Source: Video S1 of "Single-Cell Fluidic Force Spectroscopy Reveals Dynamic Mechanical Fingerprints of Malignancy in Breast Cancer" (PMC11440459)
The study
The authors use human MDA-MB-231 breast cancer cells with normal (WT), lowered (shCx43) or raised (Cx43D) levels of the gap junction protein connexin 43, and measure adhesion and other mechanical properties of cells alone or within clusters.

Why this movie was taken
It shows one adhesion measurement on an individual parental (WT) cell, meaning one without touching neighbours, on a plastic culture dish about 24 h after seeding. It is a single bright-field view; colours are not markers. The instrument is a FluidFM, whose probe is a rectangular hollow cantilever with an 8 µm opening. It can be moved towards or away from the dish (approach speed 1 µm/s) and can apply negative pressure (-600 to -800 mbar) to a chosen cell; its bending reports force. Frame interval and scale are not given, and no clock or scale bar is known.

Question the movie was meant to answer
How does a targeted single cell respond when the probe acts on it, and do other cells in view change?

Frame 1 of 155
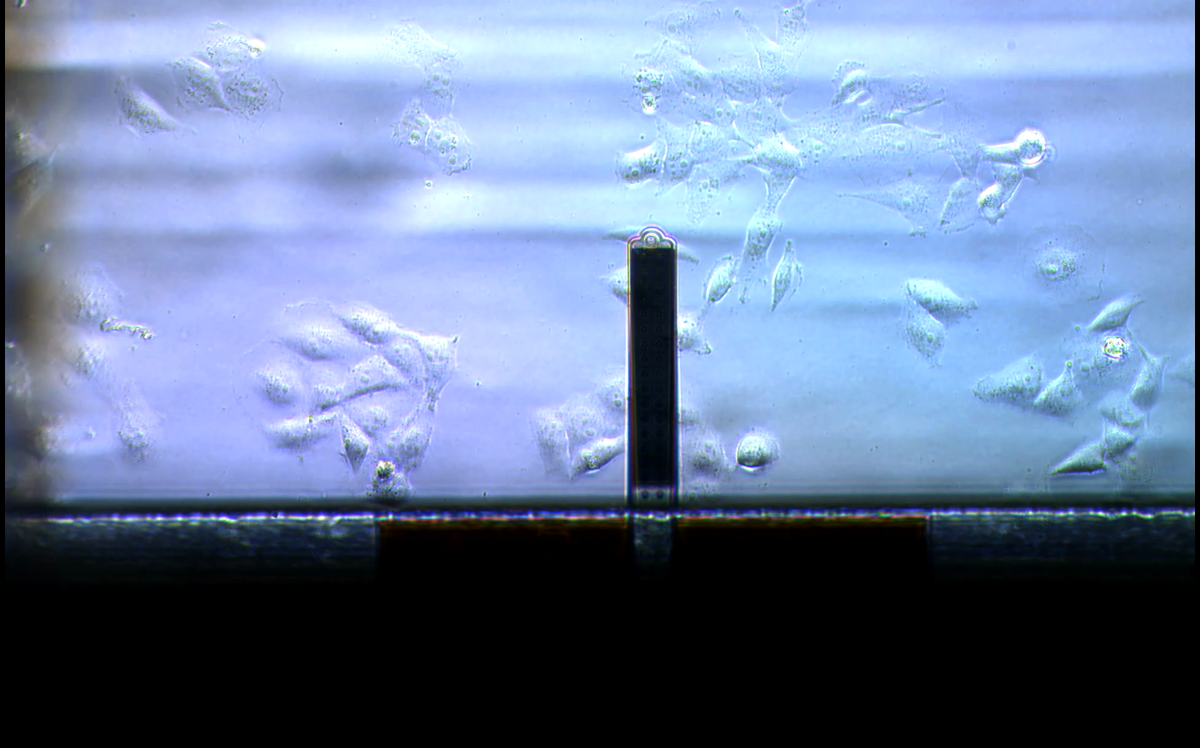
These MDA-MB-231 cells are attached to the dish and spread, the state expected a day after seeding. Most are flattened polygons or tapered spindles with thin margins, some with visible nuclei and nucleoli, so the adhesions holding them down are already established. In adherent cells generally, integrins bind matrix proteins adsorbed to the plastic and connect through talin and vinculin to contractile actin, while cadherins and connexin 43 junctions can link neighbours. None of these molecules is labelled here.

Many cells lie in loose, touching groups, whereas a few stand alone and depend only on the substrate. The measurement isolates that second case: suction should seal a cell's upper membrane to the aperture, and retraction should then load its basal adhesions until they give way. The resisting force would reflect adhesion strength, along with stretching of the cortex and membrane.

Tapered ends project on both sides of the cantilever tip, so a spindle-shaped cell probably lies beneath it and may be the target; this view cannot show whether they touch. No cell looks detached by the probe. A few rounded, refractile cells could be dividing or weakly attached, and the granular ones are possibly dying, so rounding already exists before any visible pull.

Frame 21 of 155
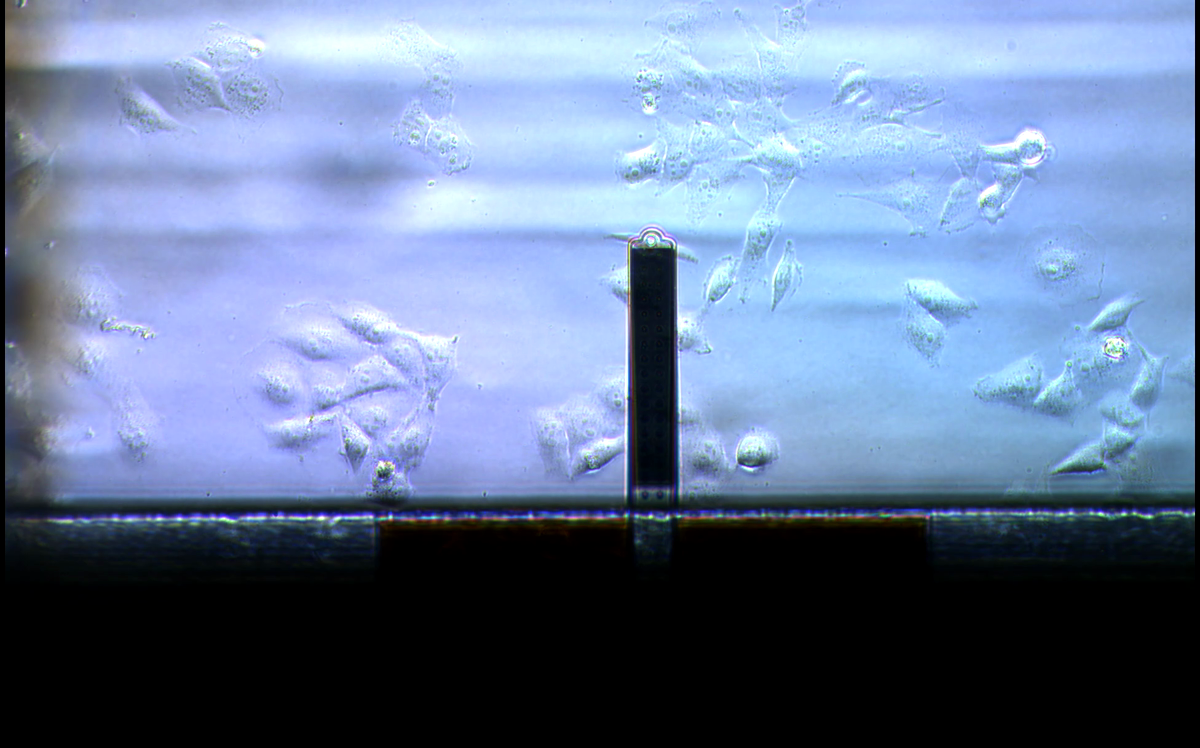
The probe has probably taken hold of the target's upper surface during this stretch. Within about the first ten frames the aperture changes from a hollow ring to a filled, bright spot, while the cantilever shaft beside it stays exactly as it was. A change confined to the opening fits membrane and cortical actin being drawn in and sealed by suction during a pause in contact. In FluidFM work on HeLa cells the probe likewise pauses on contact, suction attaches the cell to the aperture, and only then is the probe withdrawn (PMC9095720). No pressure readout is shown here, so suction is an inference.

The shaft's edge starts to defocus only after about frame 15, so a slow rise may be beginning at the end of this interval. The target's two tapered ends still project from either side of the tip with almost no shortening, so its basal adhesions are holding. The neighbouring spindles, the spread groups and the rounded cells keep their outlines, so this early stretch serves as a baseline for them.

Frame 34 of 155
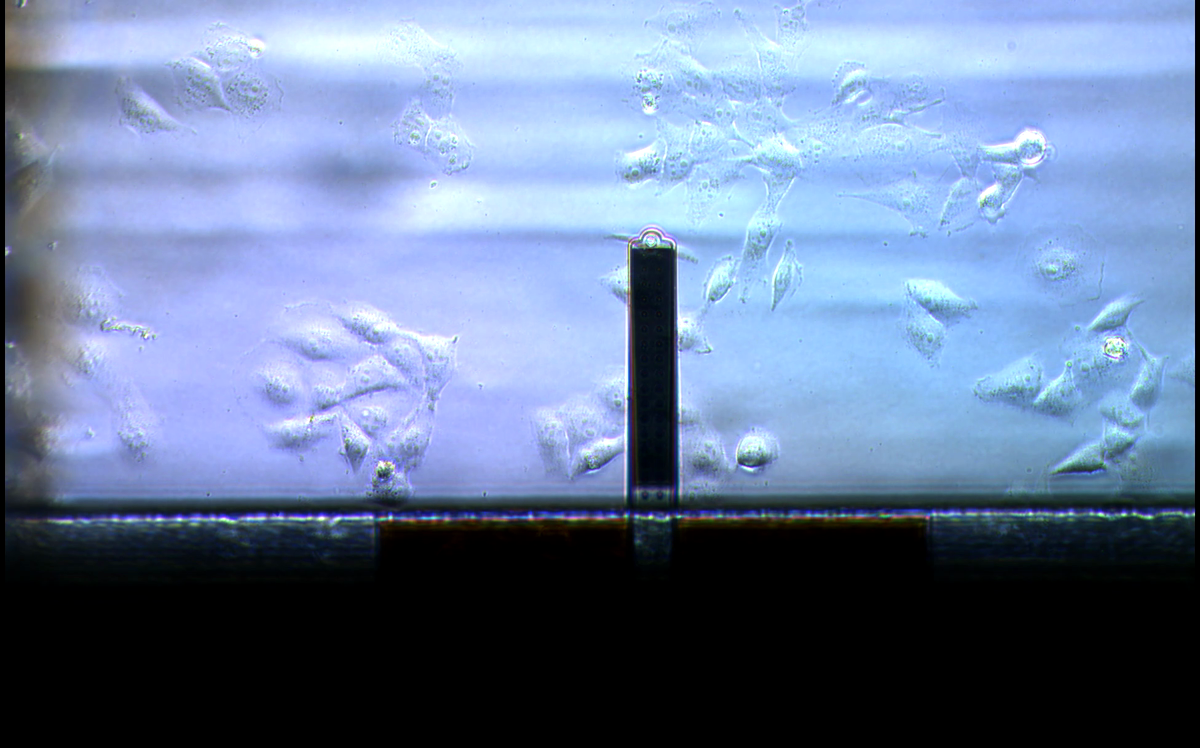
The target is probably coming under a slowly growing pull, and its adhesions still hold. The cantilever's edge goes steadily out of focus through this interval and the aperture spot keeps brightening, while cells on the dish stay sharp, which fits a probe rising slowly with the cell's upper membrane sealed to it. Both tapered ends keep their tips at nearly the same place beside the probe, so their peripheral adhesions have not let go. The end facing away from the neighbouring spindles looks slightly slimmer toward the probe, perhaps because cell material is being drawn up and in under the tip.

In HeLa cells pulled this way, traction on the substrate rises at first because contractile actin resists the lift before the bonds fail (PMC10103301). Whether this cell does so cannot be seen. The neighbouring spindles, the spread groups and the rounded cell beside the cantilever keep their outlines, so the pull is not visibly shared.

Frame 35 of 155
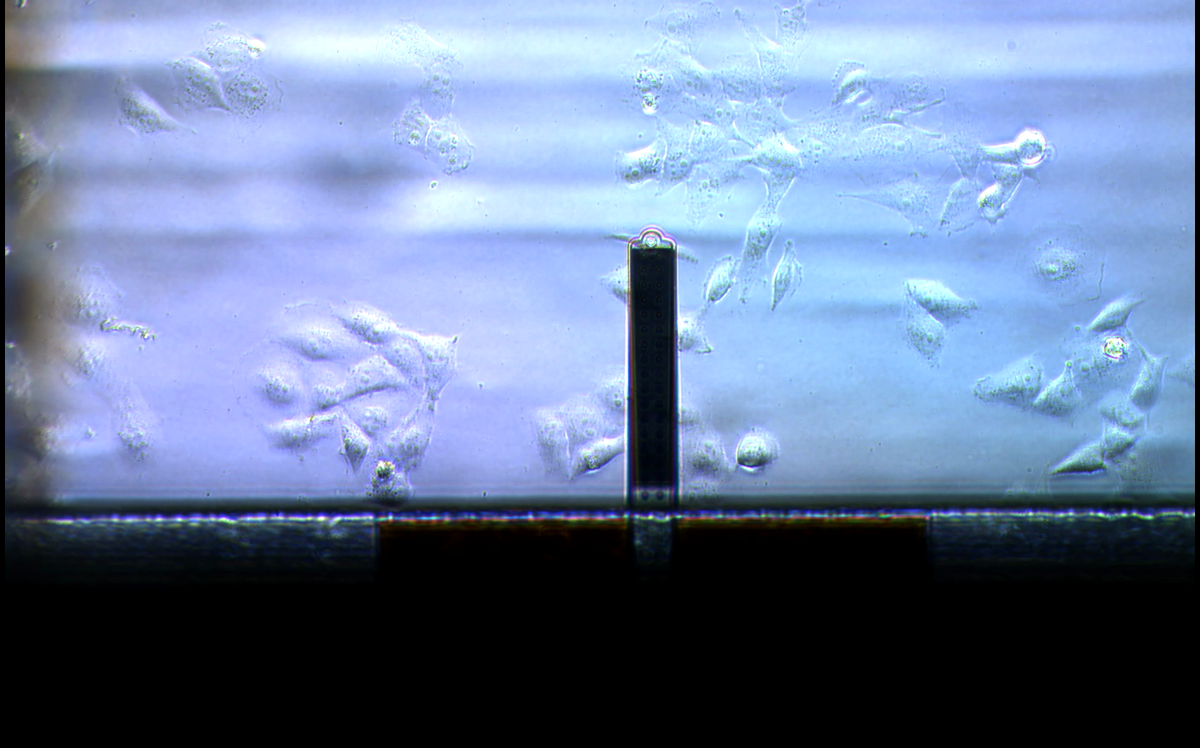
The cells do not visibly respond over this single-frame step. The probable target keeps both tapered ends in place beside the cantilever tip, so its peripheral adhesions are still holding. The slow defocus of the probe seen so far is too gradual to show between two frames. Far from the probe, the spread cells and the group with thin lamellar margins also keep their outlines and granular cytoplasm; the faint change across the field is an image-compression refresh, not a change in the cells.

One frame is probably too short for these cells to show crawling or remodelling of their adhesions, so stillness among the bystanders says little about whether they sense the probe. For the target, the step rules out only a sudden release of the visible ends, and a slowly building pull remains compatible with it.

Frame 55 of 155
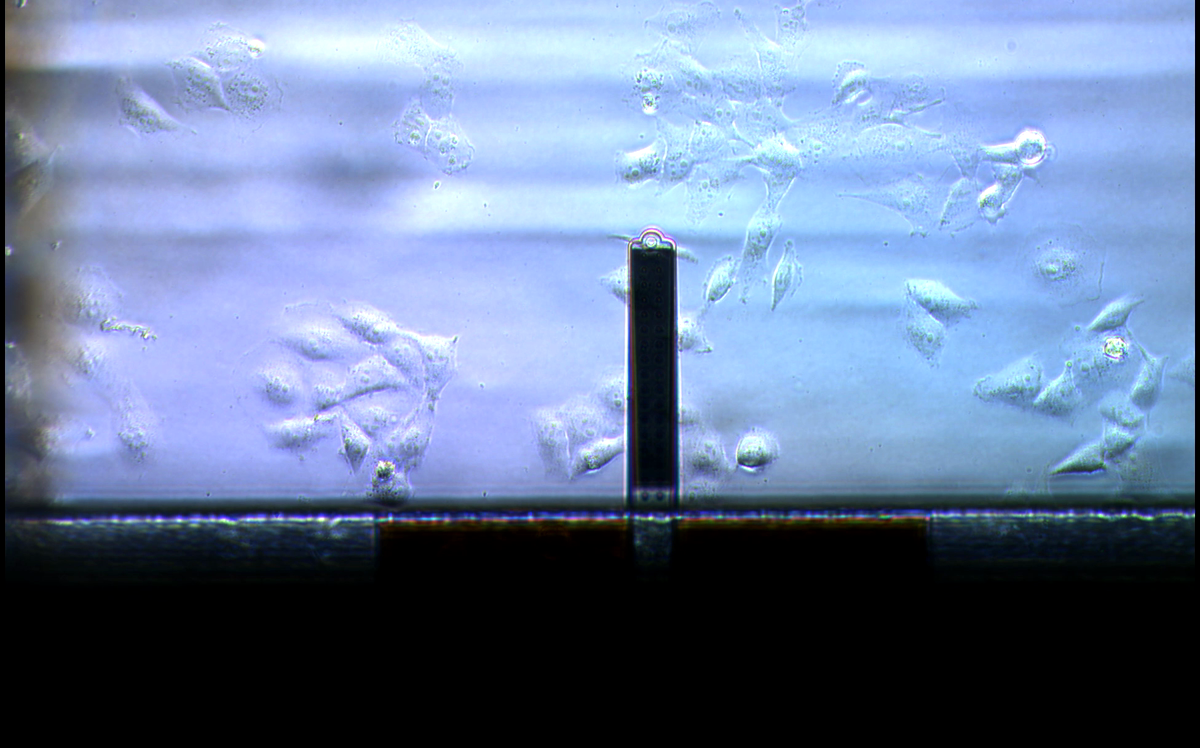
The target is beginning to yield at one end. The thin process facing away from the neighbouring spindles grows slimmer through this interval, and by its close the process starts to shorten and tilt; roughly a fifth to a third of its exposed area has gone. The opposite end, facing the spindles, keeps its length. The probe goes steadily further out of focus, which fits a continued rise with the cell held at the aperture.

Thinning before shortening is what a loaded process would show if cytoplasm and cortex are drawn toward the raised cell body while adhesions at the far tip still hold, so the tip becomes the last anchor on that side. Active contraction by the cell's own actomyosin could add to this and cannot be separated from the pull. The nearby spindles, the rounded cell and the distant groups keep their outlines, giving no sign of a disturbance beyond the target.

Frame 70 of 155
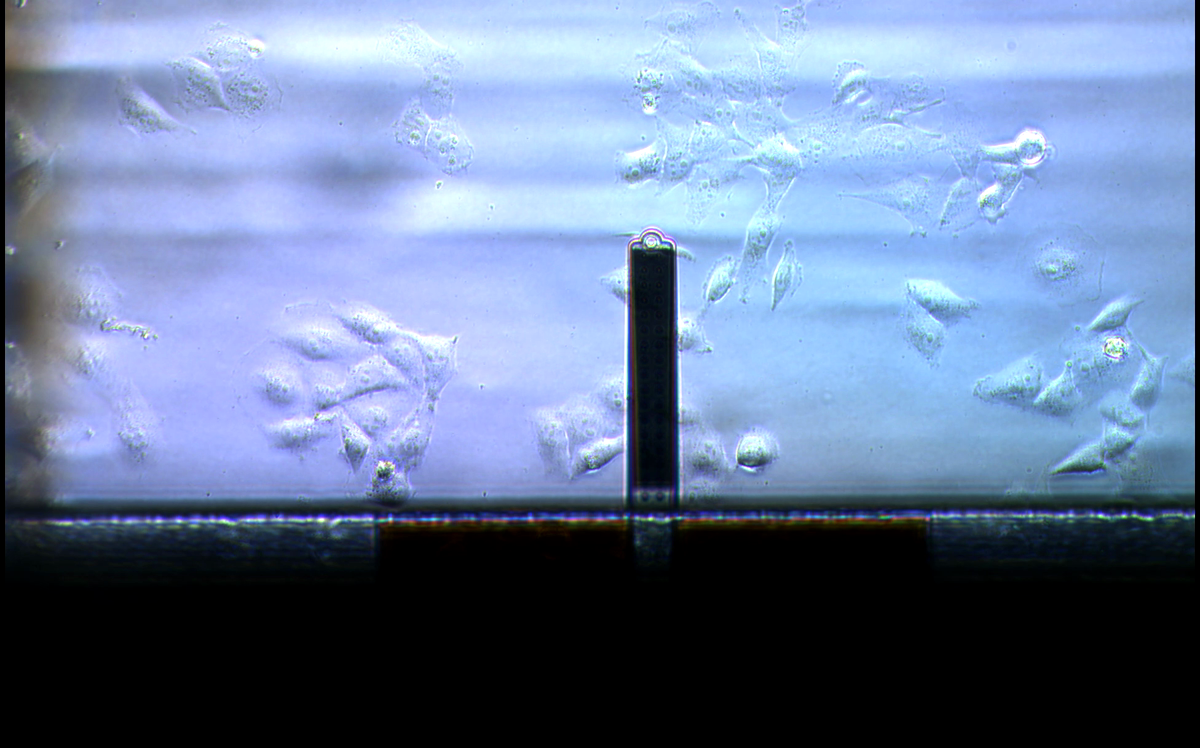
The target is now losing its hold on one side. The thin end facing away from the neighbouring spindles narrows to a sliver, draws back toward the probe and tilts, so its outermost adhesions are releasing. The opposite end has shortened only slightly and still lies flat, so the two sides are failing unequally. The probe keeps going gradually out of focus, as expected if it is rising with the cell body sealed at its aperture.

The withdrawal is gradual, with no snap between frames, which suggests that bonds along the process give way one after another as tension passes from the captured membrane through the cortex to the dish. In HeLa cells, too, detachment under suction proceeds through multiple unbinding events (PMC3527581). Once one end lets go, more of the load should fall on what remains.

The cells of the large spread group keep their contacts, pointed corners and thin margins, and the rounded cells stay in place, so the probe has caused no visible detachment beyond the target. Calcium or other chemical signalling would be invisible here.

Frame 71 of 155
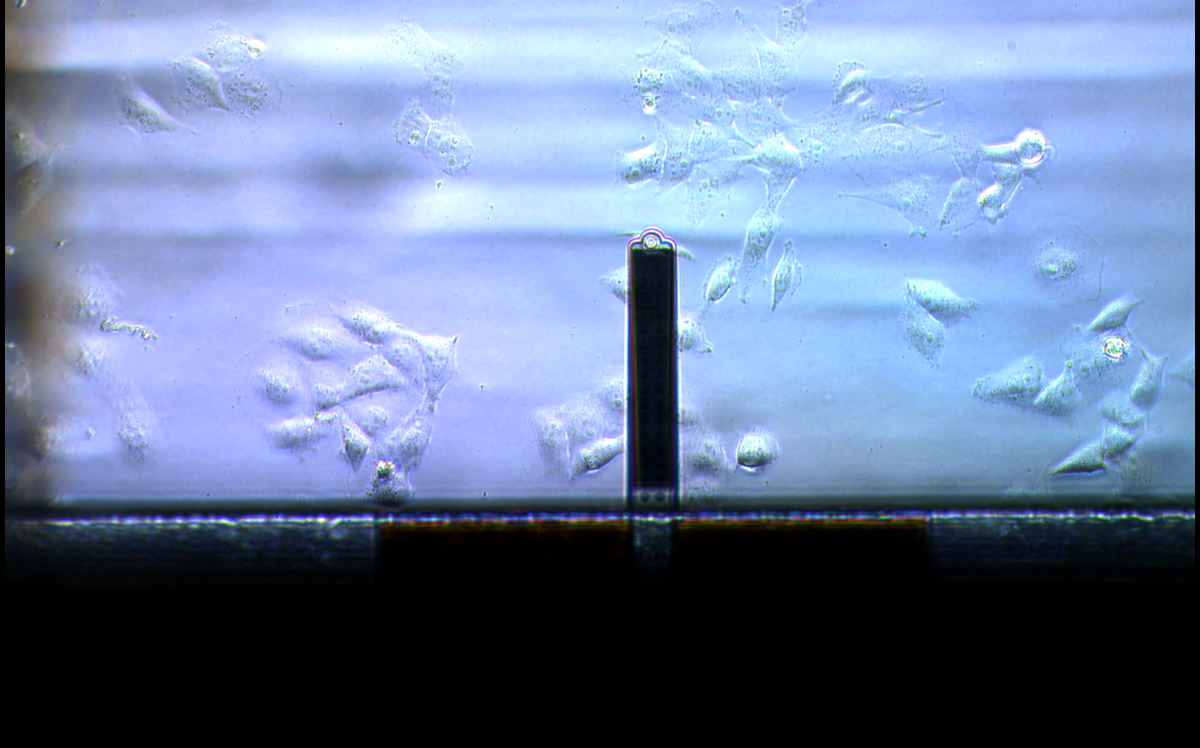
The cells do not visibly change over this single-frame step. The target's end facing away from the spindles stays as the short, tilted sliver it had become, and the opposite end still lies on the dish, so the release of its adhesions is gradual and shows no sudden jump here.

Among the bystanders, the two-cell pair away from the probe keeps its close shared border, and the nearby spindle keeps its pointed ends and thin side margin. The rounded cell near the cantilever base also stays in place, although rounded cells usually hold the dish with less contact area, so any strong fluid disturbance would probably have shifted it first. The faint change across the field is an image-compression refresh and does not indicate thinning or contraction of the cells.

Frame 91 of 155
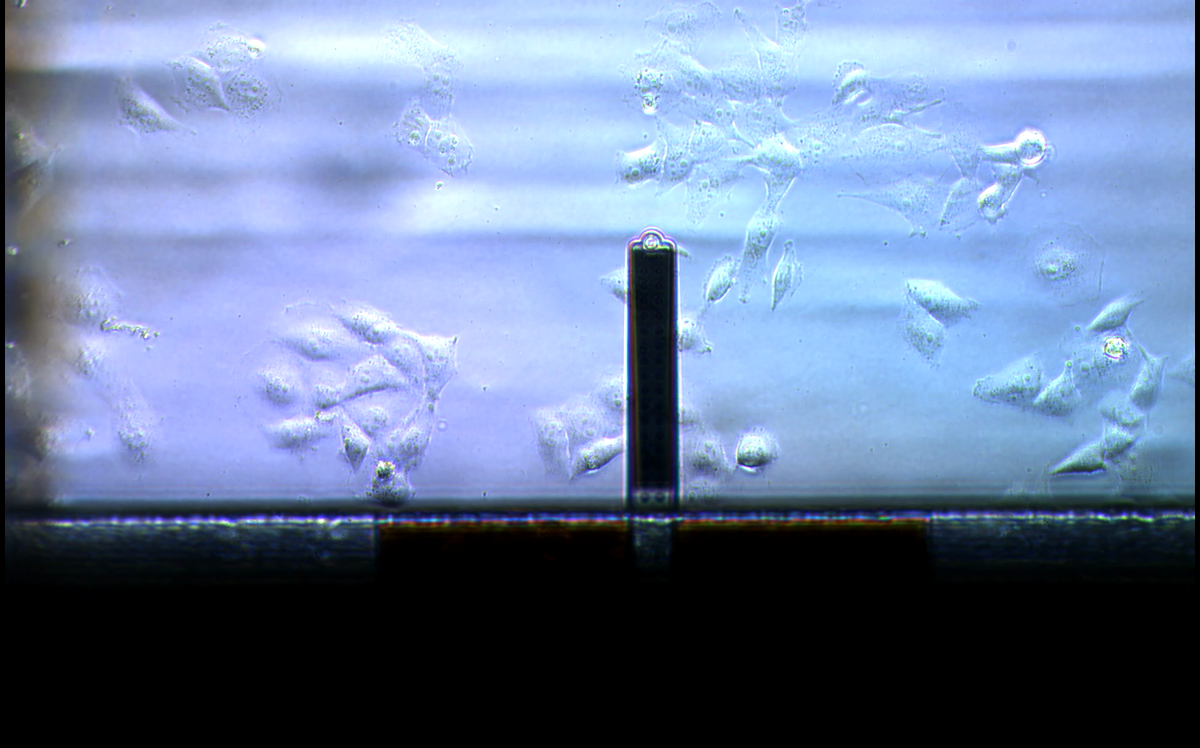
The target has released its hold on one side. The thin end facing away from the neighbouring spindles retracts steadily to a short stub by about frame 80 and is gone from view by frame 91. A process hidden only by the probe's bright edge would not shorten progressively from its far tip, so this is real withdrawal. The opposite end is also shortening: about a third of its exposed length has drawn under the tip, although its body still lies on the dish.

The probe continues to defocus, so it is probably still rising with the cell held by suction. Tension would pass from the captured membrane through the cortex to the remaining basal adhesions. With one end free, the other end and whatever adheres beneath the tip should carry more of the load.

The neighbouring spindles, the spread groups and the rounded cell near the cantilever base keep their positions. One spread cell beside the shaft slowly folds its free margin into a small ruffle, but it does not retract. This could be spontaneous lamellar activity, and nothing ties it to the pull.

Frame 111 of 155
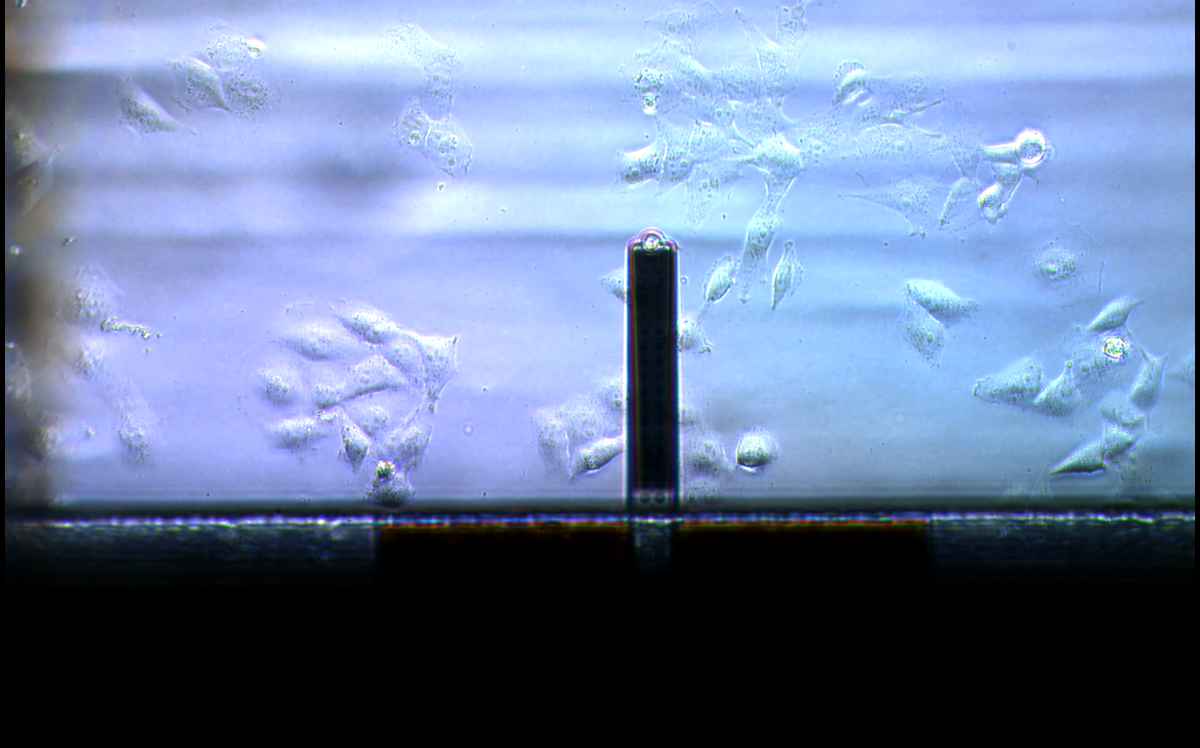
The target cell is peeling off the dish at its second end. The process facing the neighbouring spindles, still clearly on the dish at frame 91, shortens step by step, turns more in line with the tip, thins to a thread by about frame 100 and is only a faint stub by frame 111. The opposite end does not reappear, so both visible footholds have now been given up, one after the other.

The tip's outline grows softer and more fringed while the cells on the dish stay sharp, so the probe is still rising with the cell body held at its aperture. Pull then passes through the cortex to the basal adhesions, which probably fail progressively from the edges inward. Faint marks stay on the dish where the end had lain, possibly membrane or adhesion material left as it withdrew. Adhesions hidden under the tip may still hold, so full detachment is not shown.

The cell partly beneath the cantilever shaft, the spindles and the spread groups keep their footholds, so the visible mechanical effect stays with the target.

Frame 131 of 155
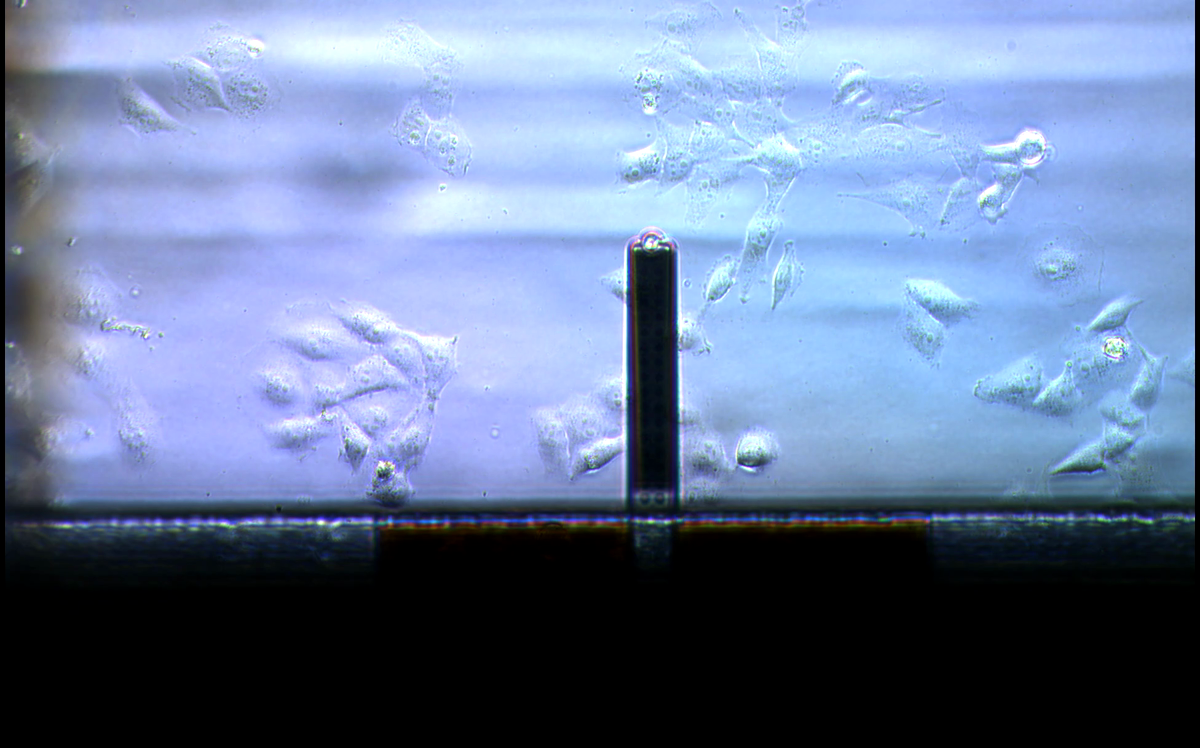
The target cell lets go of the last foothold that can be seen. The faint stub beside the tip, facing the spindles, fades and is gone by about frame 125, so no part of the cell now visibly reaches the dish. In its place a bright fold appears on the rim of the tip beside the aperture and grows. It is probably the withdrawn process or cell edge, gathered up against the probe and now lying above the dish.

The fringes around the cantilever broaden more slowly and have nearly stopped changing by the end, which fits a probe that has almost completed its rise. The cell may already be free, with membrane and cortex held by suction at the opening. Thin tethers or central adhesions directly under the tip could still remain, and without a view there or a force trace this cannot be settled.

The neighbouring spindles, the cells bordering the shaft and the rounded cell keep their footholds, so neither the pull nor any suction-driven flow has visibly weakened their attachment.

